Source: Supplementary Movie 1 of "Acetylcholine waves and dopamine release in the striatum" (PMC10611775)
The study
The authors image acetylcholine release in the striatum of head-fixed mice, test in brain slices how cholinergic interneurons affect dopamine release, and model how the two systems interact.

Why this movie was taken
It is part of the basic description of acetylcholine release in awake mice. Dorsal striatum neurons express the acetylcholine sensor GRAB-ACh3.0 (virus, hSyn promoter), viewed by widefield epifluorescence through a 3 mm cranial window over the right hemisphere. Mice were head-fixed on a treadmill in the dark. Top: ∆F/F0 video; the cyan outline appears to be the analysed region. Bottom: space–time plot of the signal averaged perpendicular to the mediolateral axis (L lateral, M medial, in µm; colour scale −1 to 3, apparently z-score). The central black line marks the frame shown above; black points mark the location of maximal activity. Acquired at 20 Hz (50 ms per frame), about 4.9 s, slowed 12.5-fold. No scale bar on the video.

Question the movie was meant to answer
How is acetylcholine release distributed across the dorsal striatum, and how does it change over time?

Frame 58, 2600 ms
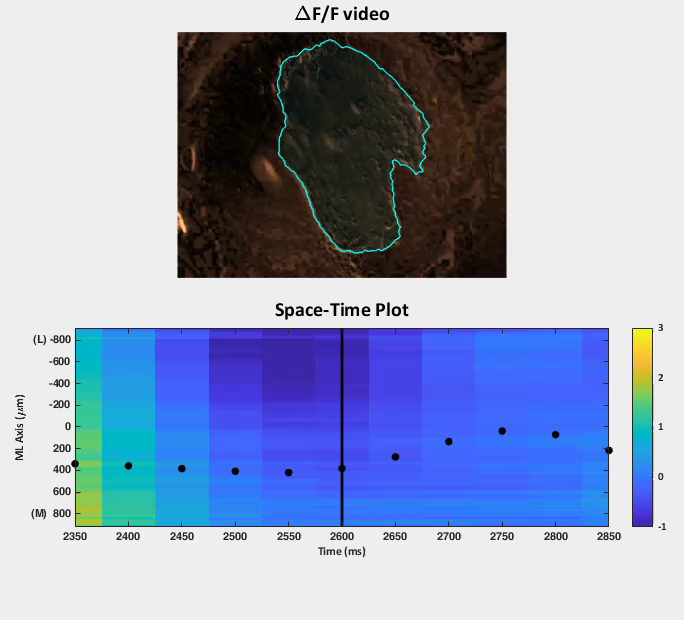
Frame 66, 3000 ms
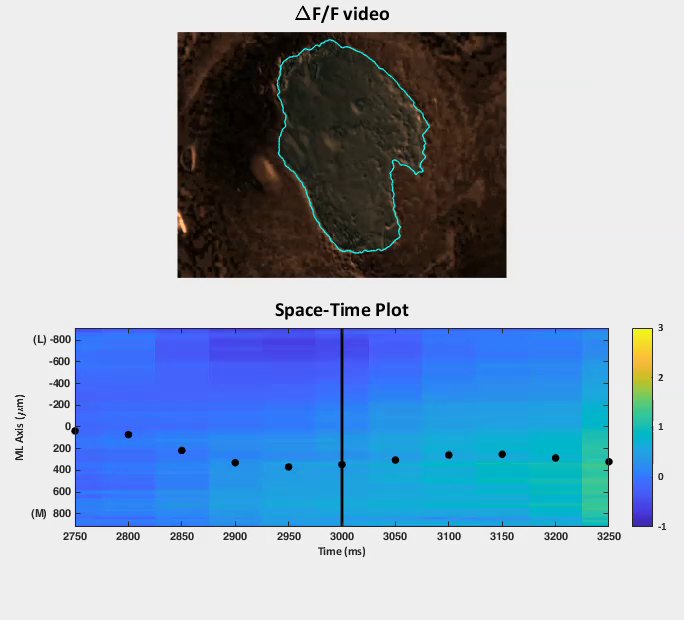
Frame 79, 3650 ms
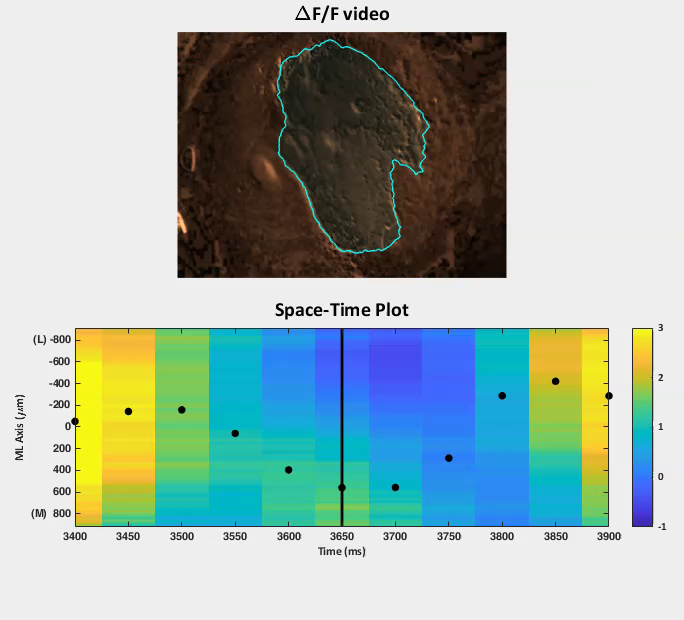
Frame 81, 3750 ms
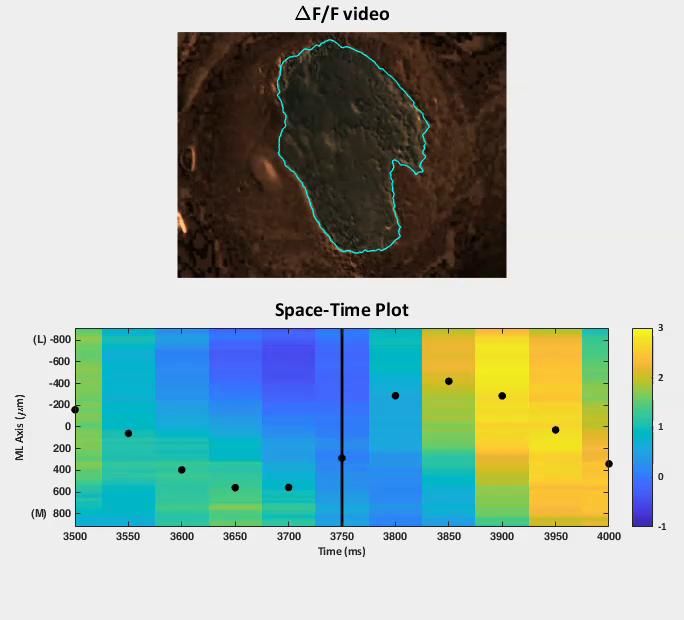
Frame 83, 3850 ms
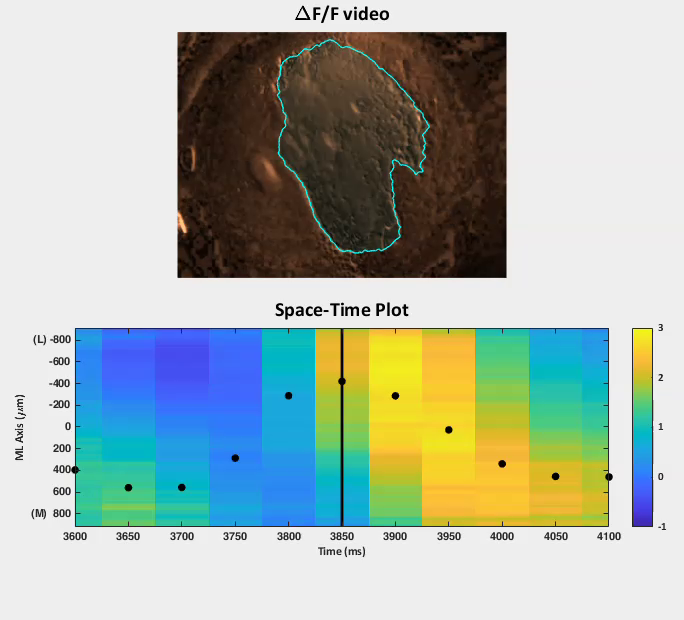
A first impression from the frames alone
A slow medial acetylcholine ramp ignites the largest event, which runs in reverse. Medial signal creeps up from near 0 at about 2850 ms to about 1 near 3220 ms while far lateral tissue dips. Within about 100 ms the whole region then exceeds 2-3. The 1-level is crossed medially near 3220 ms, centrally near 3250 ms and laterally near 3310 ms. The other strong events have a brief foot or an abrupt jump, start laterally or nearly together, and are smaller. The largest event and the only strong reversed one therefore share a 400 ms build-up. Inference: gradual medial recruitment of cholinergic interneurons may bring the network to a threshold, with the place of build-up setting the direction. A slow medial input ramp followed by a separate global drive, for example at a movement start, would look the same.

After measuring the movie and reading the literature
Slow medial acetylcholine rise before a reversed burst
In one recording, acetylcholine rose slowly for about 0.4 s in the central-to-inner striatum just before one strong, almost simultaneous burst that began slightly earlier on the inner side, but only one of three such slow rises was followed by a burst of that kind, so the rise cannot be said to have set it off.

The causal claim fails the tests I could run, and the decisive ones could not be run: there are too few events, no running or face trace, no blood-volume control and no perturbation. A slow medial-side rise preceded a medial-first burst in 1 of 3 cases (two rises in this movie, one in Supplementary Movie 2). Reversed order occurs in 1 of 4 timed upswings.

What is seen. Central and medial signal climbs from about -0.2 to 0.9 z between 2750 and 3200 ms while far-lateral tissue first dips to -0.57. The raw video agrees, far tissue stays flat and image shift is negligible. The rise is less medial than described: the most medial band gains least in the video, and just before the jump nearly all bands climb at similar slopes. The burst then starts medially first by 30-43 ms across the region, less than one frame, and this survives subtraction of the ramp. It also decays medially first. Much of the reader's roughly 90 ms delay came from a fixed threshold on a tilted baseline. The burst is largest as a regional average, not at either end.

Against ignition: medial signal climbs to 0.70 at 1300 ms and fades; at 1.48 (3650 ms) it is followed by a lateral-first burst; in Movie 2 a medial-side rise precedes a lateral-first burst. The burst is strongest laterally and in an anterolateral strip outside the outline that barely ramped.

Against my own reading: the medial lead is not just the ramp showing through. The 300 ms event had a lateral foot and a lateral-first onset, and the 2100 ms event had neither ramp nor clear direction, both as the reader's rule predicts. The strip's dark floor could hide a weak ramp.

Preferred account, about 55%: a slow rise followed by a separate near-global drive. Separateness is inferred and the nature of the drive untested. Cholinergic transients at movement onset are known and these mice were allowed to run, but the authors told reviewers the mice were stationary. Threshold ignition I put near 10%.

The source paper already reports waves both ways, about 80% lateral to medial. Fig. 1 and Supplementary Fig. 1 show no analysis of build-up. Slow cholinergic rises are described elsewhere. What remains new is one described event in one mouse. The authors' longer recordings, with running speed, could test whether pre-event slope predicts direction.

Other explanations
1. Threshold ignition by medial build-up, whose site sets direction. About 10%. For: time order and leading side agree here; the 300 and 2100 ms events are compatible with the direction rule; order survives ramp subtraction. Against: 1 of 3 slow medial rises gave a medial-first burst; lateral-first burst at 3900 ms after higher medial signal; burst strongest away from the ramp.

2. Ordinary minority-direction wave with a coincidental slow foot. About 20%. For: the paper reports about 80% lateral to medial, so roughly a fifth the other way; medial-over-lateral excess above 0.5 z is common in this clip, mostly as tails of earlier waves. Against: leaves the ramp unexplained.

3. Recovery from the preceding undershoot, shallower medially (-0.05 against -0.93 z at 2550 ms). About 7%. For: medial tissue starts higher; late slopes are region-wide. Against: medial rises well beyond its 2600-2750 ms plateau and lateral dips again at 2950 ms.

4. Motion, blood volume or display. About 3% for the burst's order, more for the slow ramp. For: single excitation band with no reference channel described; clipped scale. Against: shift at most 0.05 px, flat far field, unclipped video agrees. A local haemodynamic share of the ramp is untested.

About 5% is left for causes not considered.

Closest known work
NEAREST: PMC10611775 (source, opened): same data; waves in both directions, about 80% lateral to medial. What is left as new is only a description: in one event a slow, medially biased rise came before a burst with a 30-43 ms medial lead.

PMC6457892 (Howe 2019, passages opened): synchronous cholinergic transients at movement onsets in dorsal striatum. Same kind of large synchronous event; no wide-field map or medial ramp in the passages read.

PMC10259987 (Mohebi 2023, passages opened): fast cholinergic ramps in accumbens during approach. Different region; no wave or ignition in the passages read.

PMC12711930 (passages opened): acetylcholine ramps over the last 5 s before outcome in about half of trials in dorsal striatum; no clear propagation. Slower and task-bound.

PMC6338468 (Rehani 2019, passages opened): cholinergic neuropil calcium rises from 2 s before somatic events. A build-up before events, small field, no direction analysis in the passages read.

PMC12137636 and PMC12871720 (passages opened): striatum-wide acetylcholine maps; the second includes locomotion initiation. No ramp-triggered wave in the passages read.

The dopamine-wave study cited by the source was not found by my searches and was not opened.

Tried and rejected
Saturation: kymograph clips at 3, but the unclipped video gives the same order.

Ramp shifting the crossing times: it inflates the first reader's roughly 90 ms delay (fixed level of 1), but 30-43 ms remains after local baselines and ramp subtraction.

Motion: at most 0.05 px on an already motion-corrected movie.

Lamp change: far tissue flat during the ramp.

Hidden early lateral start outside the outline: not seen; anterolateral strip half-rise 3314 ms, as lateral tissue. Its dark floor may bias this late. The earliest half-rise is at the medial edge, inside and just outside the outline (3285 and 3281 ms), which favours a real medial lead.

Failed step: first outline mask was empty; repaired in a check.

Not run: tests over many events, running-speed alignment, blood-volume control, lag of the last Movie 2 event, digitising Fig. 1d and h.

